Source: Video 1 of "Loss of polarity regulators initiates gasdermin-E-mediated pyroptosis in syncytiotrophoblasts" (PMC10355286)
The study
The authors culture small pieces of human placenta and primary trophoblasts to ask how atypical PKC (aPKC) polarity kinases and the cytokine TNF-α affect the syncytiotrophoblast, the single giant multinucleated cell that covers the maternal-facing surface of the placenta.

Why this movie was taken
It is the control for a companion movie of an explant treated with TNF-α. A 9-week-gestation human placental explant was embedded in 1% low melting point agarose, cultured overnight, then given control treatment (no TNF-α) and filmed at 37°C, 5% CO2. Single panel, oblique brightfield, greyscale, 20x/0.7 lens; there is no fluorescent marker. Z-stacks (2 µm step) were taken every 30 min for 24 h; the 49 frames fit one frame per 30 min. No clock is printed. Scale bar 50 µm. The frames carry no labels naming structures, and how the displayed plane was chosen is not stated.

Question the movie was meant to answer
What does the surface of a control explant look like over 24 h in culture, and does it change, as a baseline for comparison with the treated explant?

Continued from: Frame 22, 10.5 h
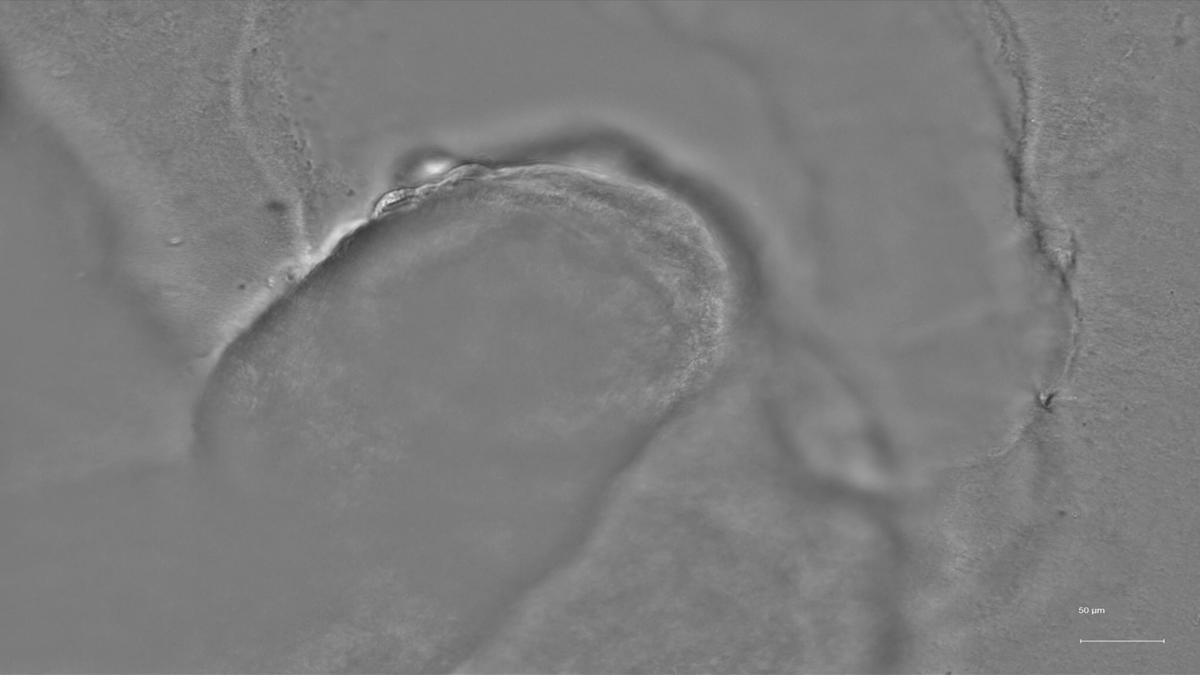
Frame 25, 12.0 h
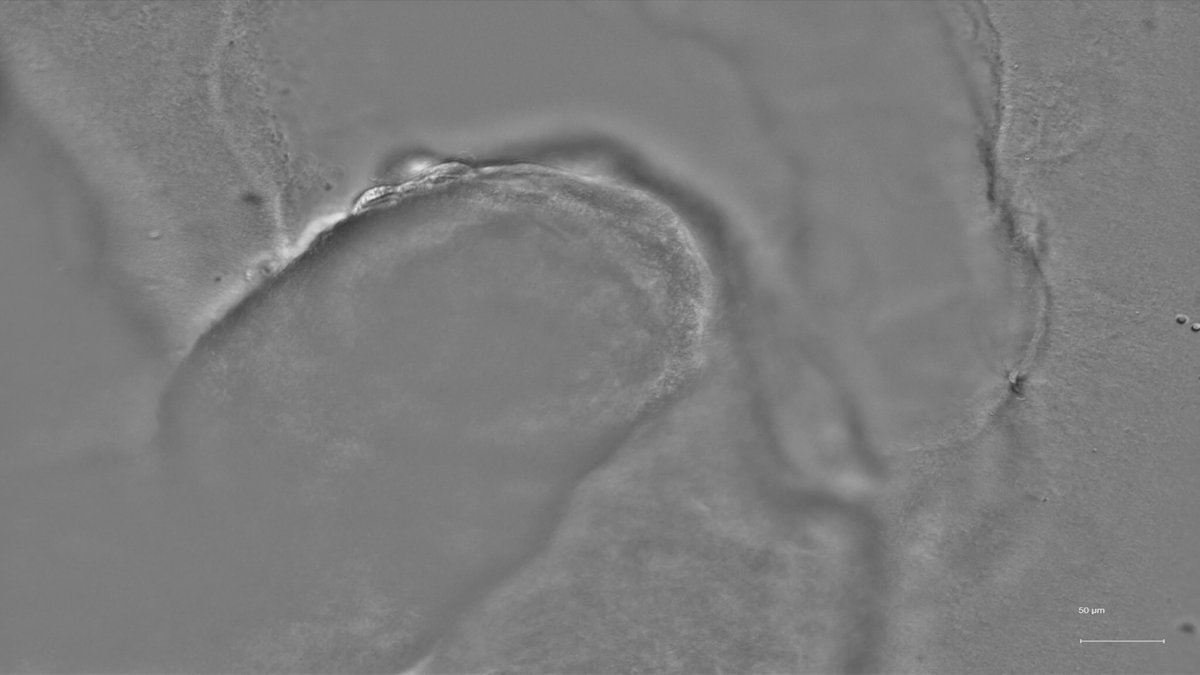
The villus covering stays intact over these 90 minutes while the explant keeps leaning in an unevenly shifting gel. The tip and rounded body travel about 11 µm, the granules beside the flank about 13–17 µm, and the lower part of both flanks roughly 20 µm. That gradient suits a continued pivot, but particles on the far side of the explant also move about 19 µm, so deformation of the agarose probably contributes. Nothing points to contraction or swelling.

The syncytiotrophoblast's low arch beside the rounded body gains a clearer outer rim with further lines beneath it, and increasingly covers the body's bright cap. This sharpens gradually, so a surface wrinkle or fold turning into focus is more likely than a bleb inflating; slow thickening of the layer remains possible. The neighbouring granular fold keeps its length and cleft. The rounded body remains attached, and I see no rupture or shedding halfway through the recording.

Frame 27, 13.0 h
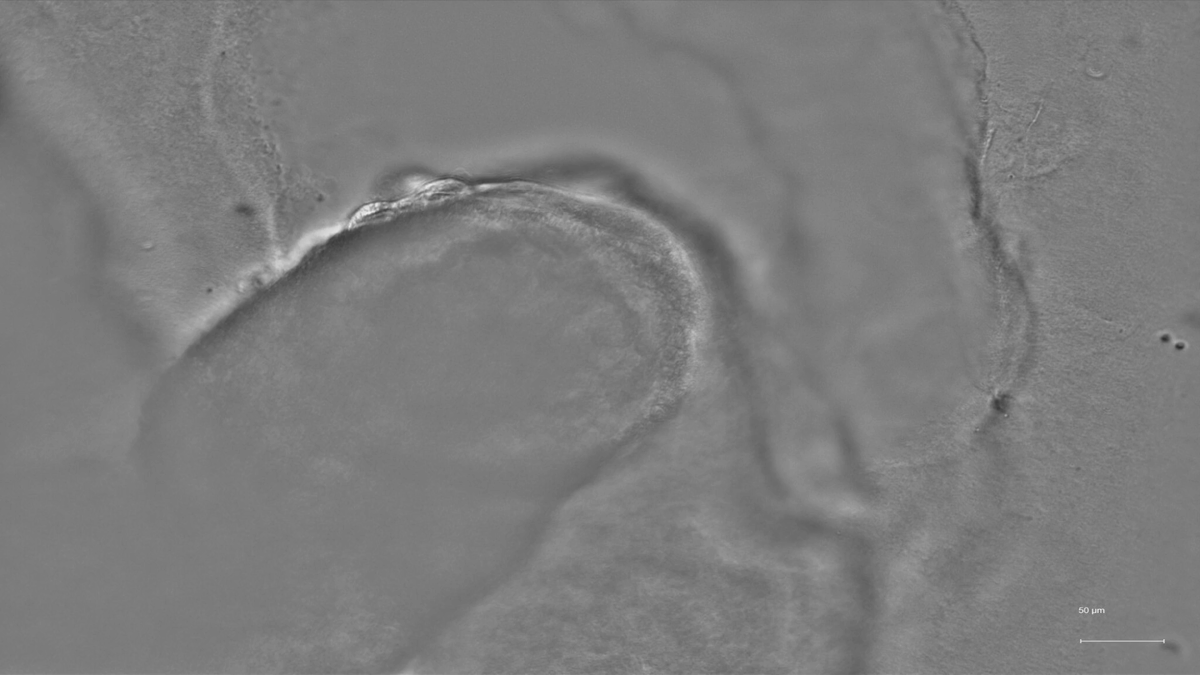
The villus covering stays intact this hour, and the explant keeps leaning as the gel shifts unevenly around it. The rounded body, fold and nearby granules travel about 8–11 µm and the lower flank roughly 12–14 µm, but particles across the field move about 14 µm, so gel deformation could explain much of the difference.

At the tip, a granular band roughly 25 µm deep stands out a little better from the smoother interior. It probably represents the trophoblast covering, syncytiotrophoblast over cytotrophoblast, seen obliquely around the stromal core. The gradual sharpening suits a change of viewing plane better than thickening.

The syncytiotrophoblast's granular fold keeps its cleft, while the low arch still overlaps the rounded body's cap. The faint, thin-walled loop just outside the arch, about 10 µm wide, has now been traceable since about 7.5 h. A bleb driven by cortical actomyosin would normally retract sooner, so an attached vesicle or a fixed surface loop is more likely, and it shows no growth. I see no rupture or shedding.

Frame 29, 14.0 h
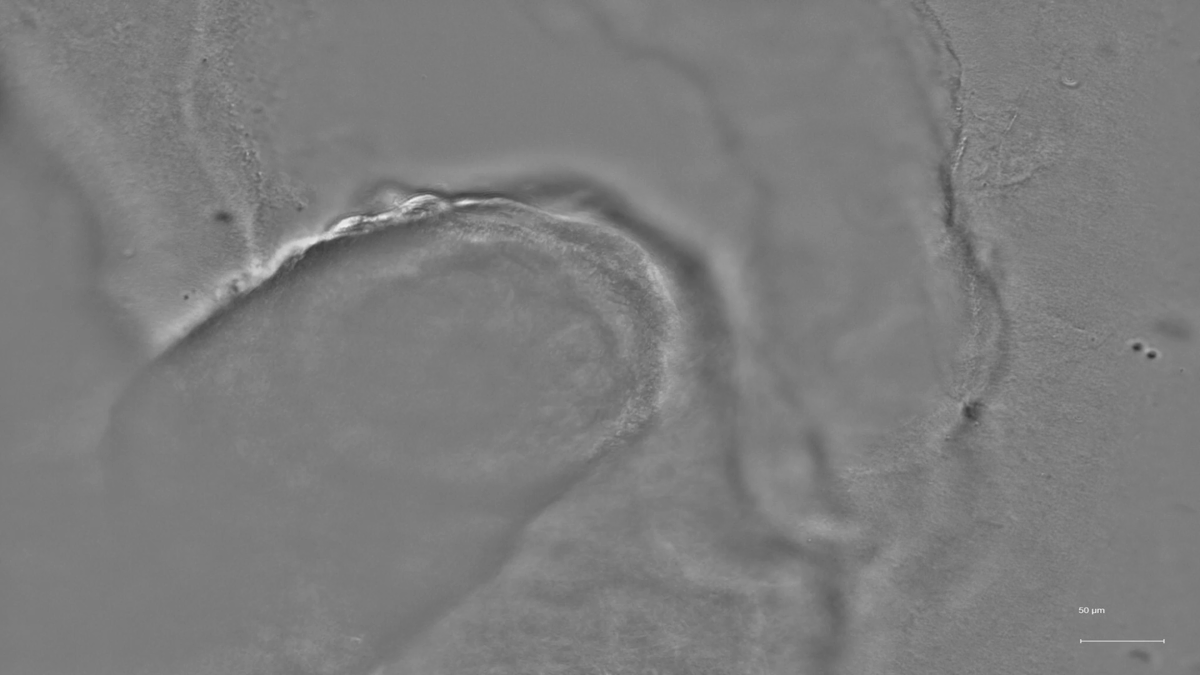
The villus covering stays continuous this hour, and the explant moves mainly as one piece with its surroundings. The tip, surface folds and flanks travel roughly 17–19 µm, as do the particles on the far side and the blurred neighbouring tissue, while the granules beside the flank move about 12–14 µm. With no clear gradient along the villus, shared drift and uneven gel deformation explain this step better than further leaning, and nothing suggests contraction.

The syncytiotrophoblast's granular fold looks lower and its cleft is harder to see by 14.0 h. The fold could be flattening, but it has faded and returned before, so the viewing plane probably changed again. The low arch persists, and the rounded body remains beside it as a blurred glow within a dark halo, which suggests it is passing out of focus rather than detaching or being resorbed. The small loop remains faint without growing.

At the tip, the probable trophoblast band shows finer inner lines around the stromal core, without measurable thickening. I see no rupture or shedding.

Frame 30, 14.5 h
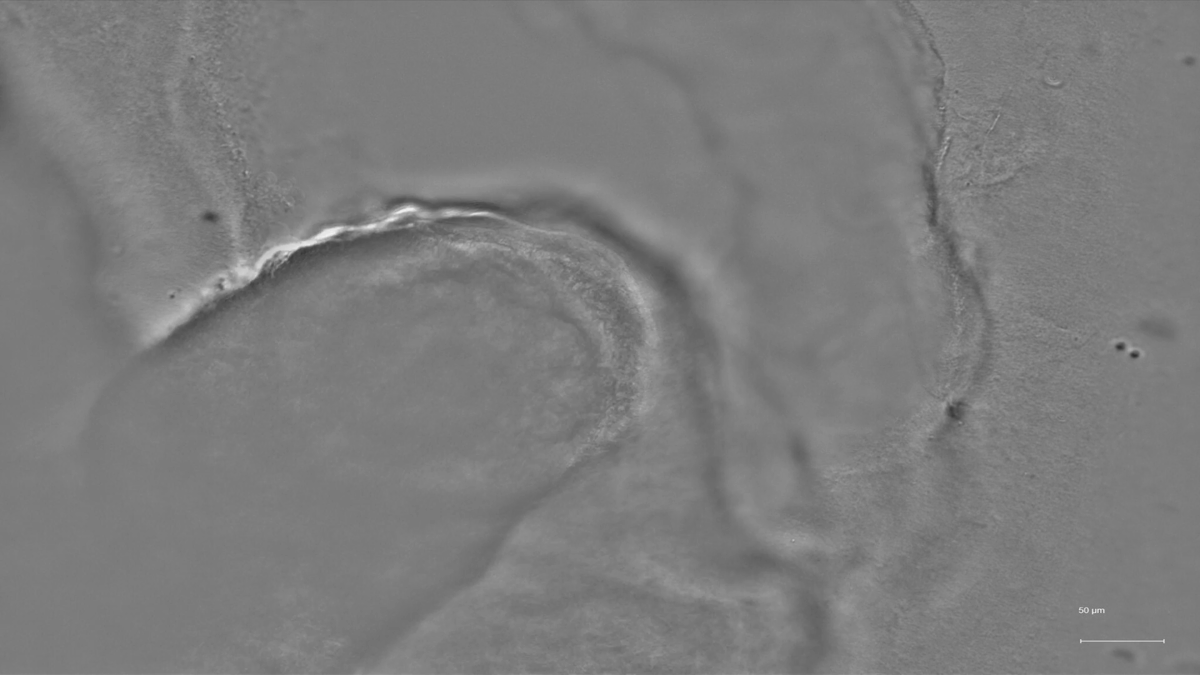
The villus covering stays continuous this half hour, but its surface relief is blurring. The syncytiotrophoblast's granular fold loses its cleft and sharp rim, while the low arch keeps its height as a softer bump and the rounded body leaves only a dim glow beside it. The small loop can no longer be picked out. Flattening would lower the arch as well, so a tilt or a changed focal plane is more likely; the outline also sits about 7 µm closer to the villus core while nearby granules mainly move sideways. Further along the flank toward the debris, another low bump begins to show a grainy interior.

At the tip, the probable trophoblast band shows a finer, pebbly texture around the stromal core without clear thickening. Nuclei, vesicles or surface texture seen obliquely could produce it, but the layers remain unresolved. The tip and lower flank travel roughly 13–14 µm, against about 6–10 µm for the particles, which suits renewed slight leaning, though the gel is still deforming. I see no rupture or peeling.

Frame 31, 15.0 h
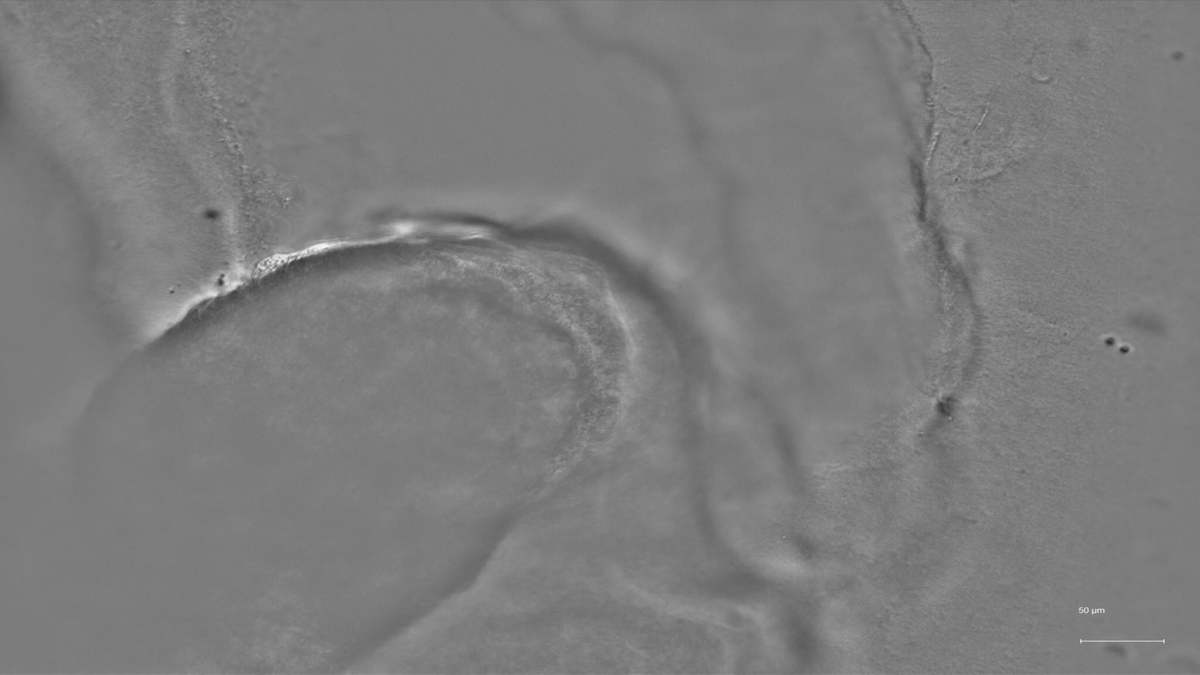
The villus tip is drawing back within its gel, while its covering stays continuous wherever the edge is in focus. The tip retreats about 11–14 µm and the folded shoulder drops about 8–10 µm toward the core. The paired particles across the field move only about 6–7 µm, and the gel beside the flank 3–4 µm. The far particles stay sharp, while a blurred particle beside the villus begins to sharpen, so the villus and the gel next to it are probably tilting or sinking through the focal plane. Real shortening, through fluid loss or stromal contraction, remains possible.

The syncytiotrophoblast's arch has not flattened: it persists as a bright blurred patch just outside the sharp edge, where the shared movement would carry it. Nearer the debris, the bump that looked grainy at 14.5 h turns sharp, about 20–25 µm long and packed with droplets of 1–2 µm. These could be vesicles or lipid droplets in syncytial cytoplasm; because the outline was already there, focus is likelier than new vacuolation. Faint thin-walled loops, 10–20 µm wide, lie in the gap beside it, their origin unseen.

The probable trophoblast band at the tip shows rounded units 4–5 µm across, without clear thickening. I see no rupture or peeling.

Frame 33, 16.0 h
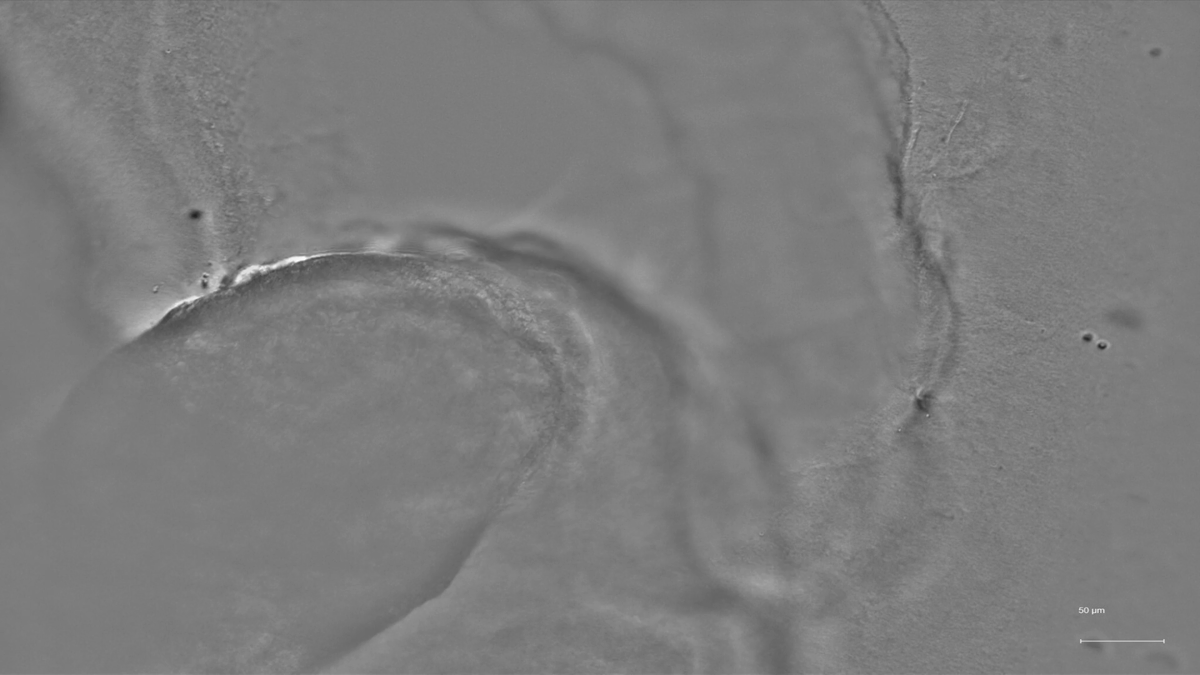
The villus tip keeps drawing back while its covering stays continuous where the edge is in focus. Over this hour the tip and the lower flank both retreat about 20 µm, against roughly 14 µm for the paired particles and 10 µm for the gel beside the shoulder. Tip and flank moving together favour sliding or tilting of the whole villus over local shortening, although stromal contraction or fluid loss cannot be excluded.

A blurred outer contour around the tip moves more like the gel, so the space between it and the tip widens. It may be the wall of the agarose pocket the villus is leaving, but another part of the villus at a different depth is also possible; lifting of the syncytiotrophoblast is not shown. The arch still shows as a blurred bright patch outside the sharp edge, with a faint halo where the rounded body was, so both have left the focal plane rather than the tissue.

The droplet-filled bump stays about the same length while its droplets blur. The probable trophoblast band keeps its rounded units toward the shoulder but fades and looks slightly narrower at the tip, which suits tilting and argues against progressive vacuolation. I see no growing blebs or rupture.

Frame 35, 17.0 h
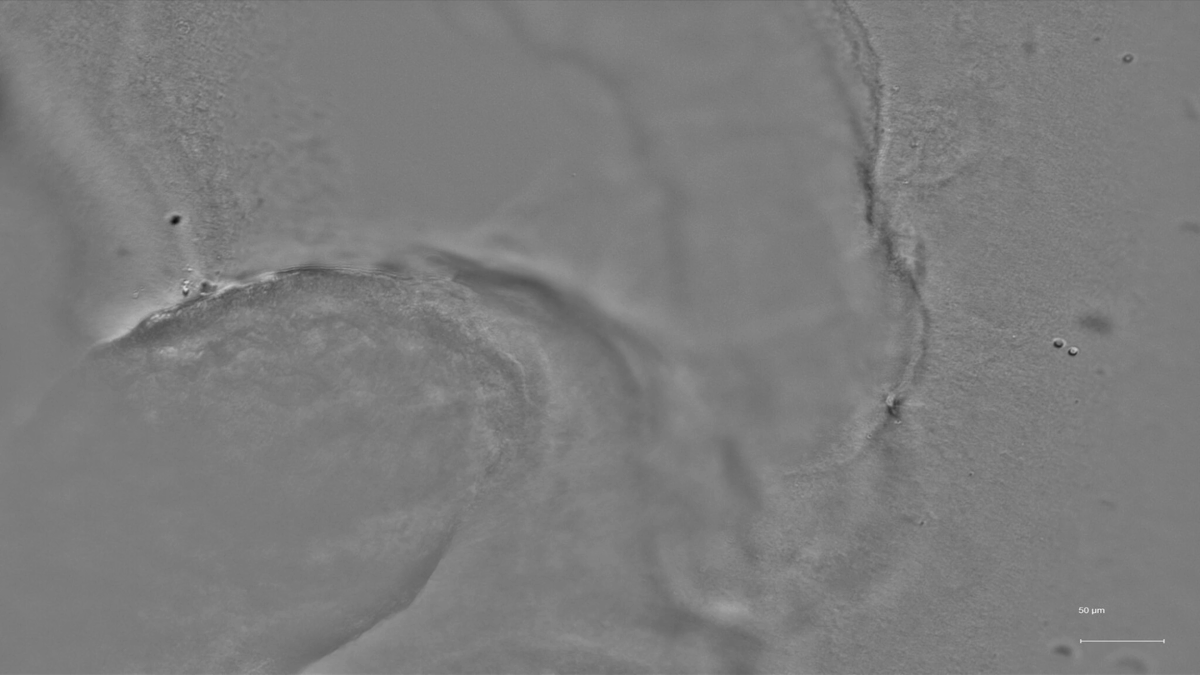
The villus tip keeps drawing back, and its covering stays continuous where the edge is in focus. Over this hour the tip retreats about 25 µm and the lower flank about 21 µm, against 18 µm for the paired particles and 12 µm for the debris near the shoulder. The tip moves at much the same pace in both half hours, so a slow tilt or slide still explains this better than a contraction pulse, though some shortening remains possible. A particle in the gel beside the villus sharpens strongly while those across the field do not change focus, which supports tilting or sinking on this side.

The blurred outer contour now retreats roughly as far as the tip, and the gap between them stops widening. This weakens my suggestion of an agarose pocket wall; the contour is more likely part of the same explant at another depth.

In the probable trophoblast band, the rounded units become less distinct while a fine inner line sharpens at the tip, again suggesting a change of viewing plane rather than progressive vacuolation. A thin-walled loop about 23 µm wide, larger than the one seen on the arch, overlies the shoulder sharply only at 16.5 h; a brief bleb or an out-of-plane vesicle could both explain it. I see no rupture or peeling.

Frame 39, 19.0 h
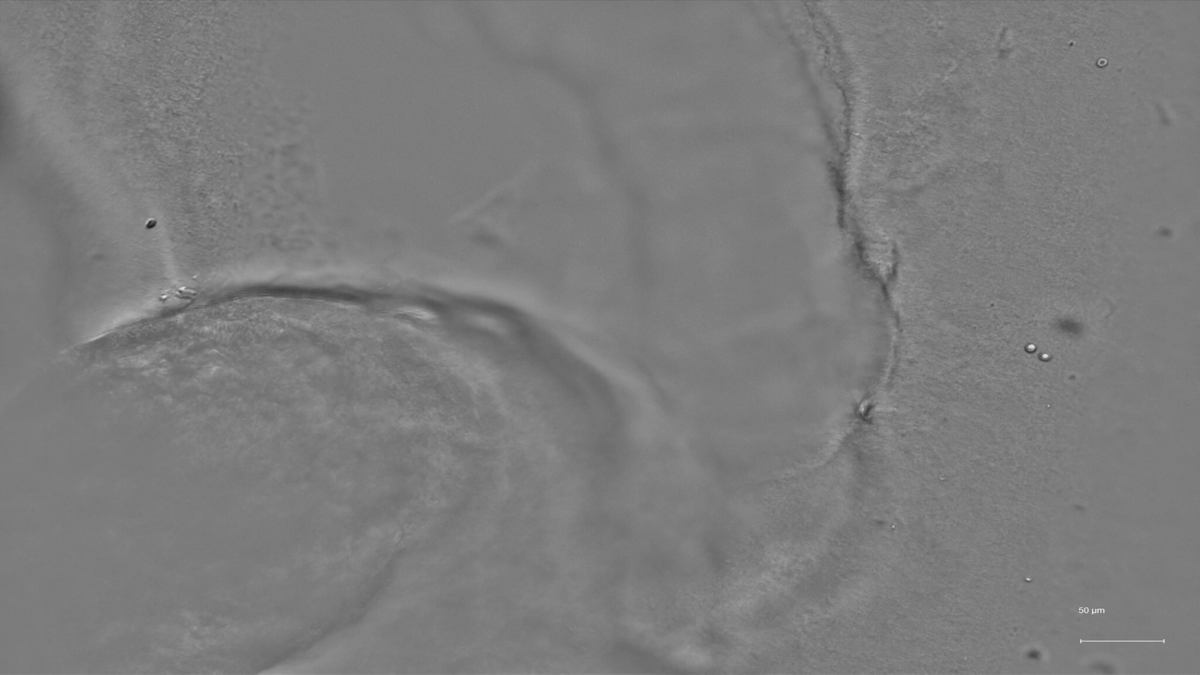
The villus tip keeps drawing back, but more slowly relative to its gel. Over these two hours its fine inner line retreats roughly 29 µm, against about 17 µm for the paired particles and 14 µm for the debris near the shoulder. A lag that took one hour before now takes two, so the tilt or slide is probably easing, with no contraction pulse.

From 18.0 h, two bright lens-shaped patches, each about 20–30 µm long, build up just beneath the shoulder's outer contour. They could be small fluid spaces under a lifting syncytiotrophoblast, but the lower flank and tip band blur over the same period, so surface folds refracting light as the villus tilts out of the focal plane are more likely. The sharp shoulder line now runs smoothly into the blurred outer contour, which further suggests that contour is this explant's own surface at another depth.

From 18.5 h a faint arc lies just outside the shoulder, close to where the surface would have carried the loop seen at 16.5 h, so a lasting vesicle fits better than a brief bleb. The trophoblast band is too indistinct to judge thickness or vacuolation. I see no rupture, peeling or released fragments where the edge can be followed.

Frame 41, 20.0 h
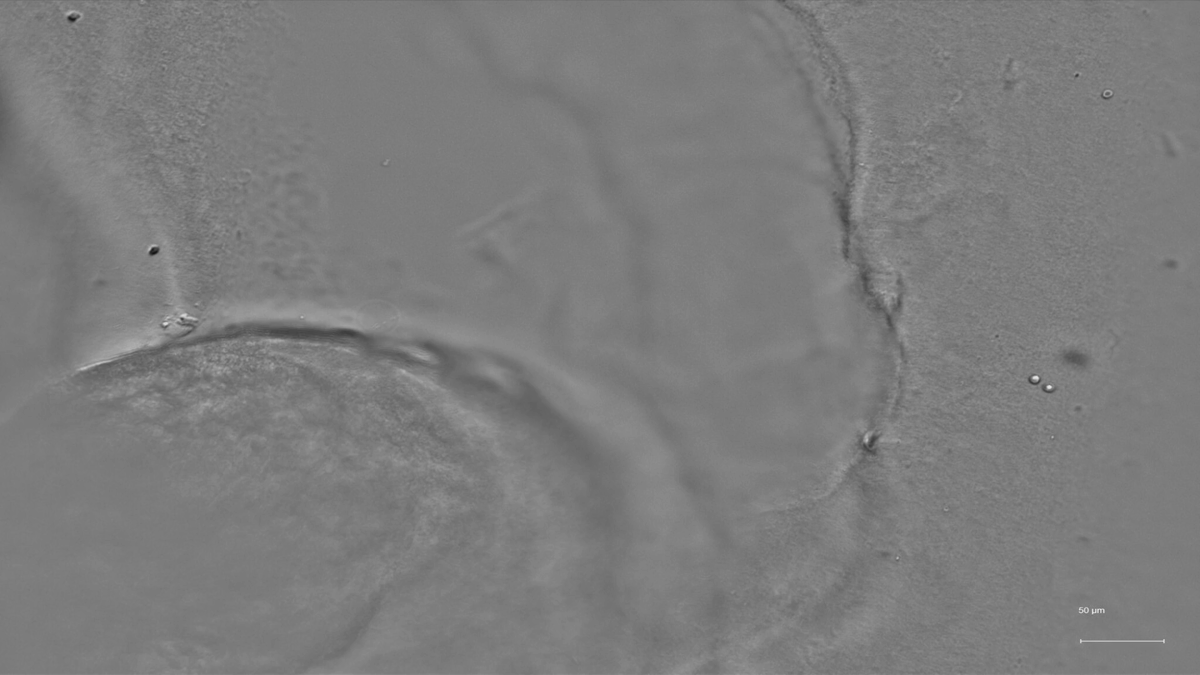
The villus covering stays continuous over this hour, and most of its movement is shared with the gel. Explant and particles barely move until 19.5 h, then travel together by 20.0 h: the paired particles about 19 µm and the debris near the shoulder about 17 µm. A whole-field jump like this points to gel or stage movement, not contraction. The shoulder drops about 4–5 µm further than the gel beside it, so some tilting probably continues.

The two bright patches beneath the syncytiotrophoblast's outer contour persist without lengthening or joining, and the one nearer the tip becomes more diffuse. This argues against a spreading separation of the layer and suits folds seen out of focus. Just outside the shoulder, a faint thin-walled loop roughly 20–25 µm wide becomes clearer. Its arc has been visible since 18.5 h, and it matches the width of the loop at 16.5 h, so the two are probably one vesicle passing in and out of focus. It travels with the surface in this hour and could be attached, but new growth is not shown. I see no rupture or peeling.

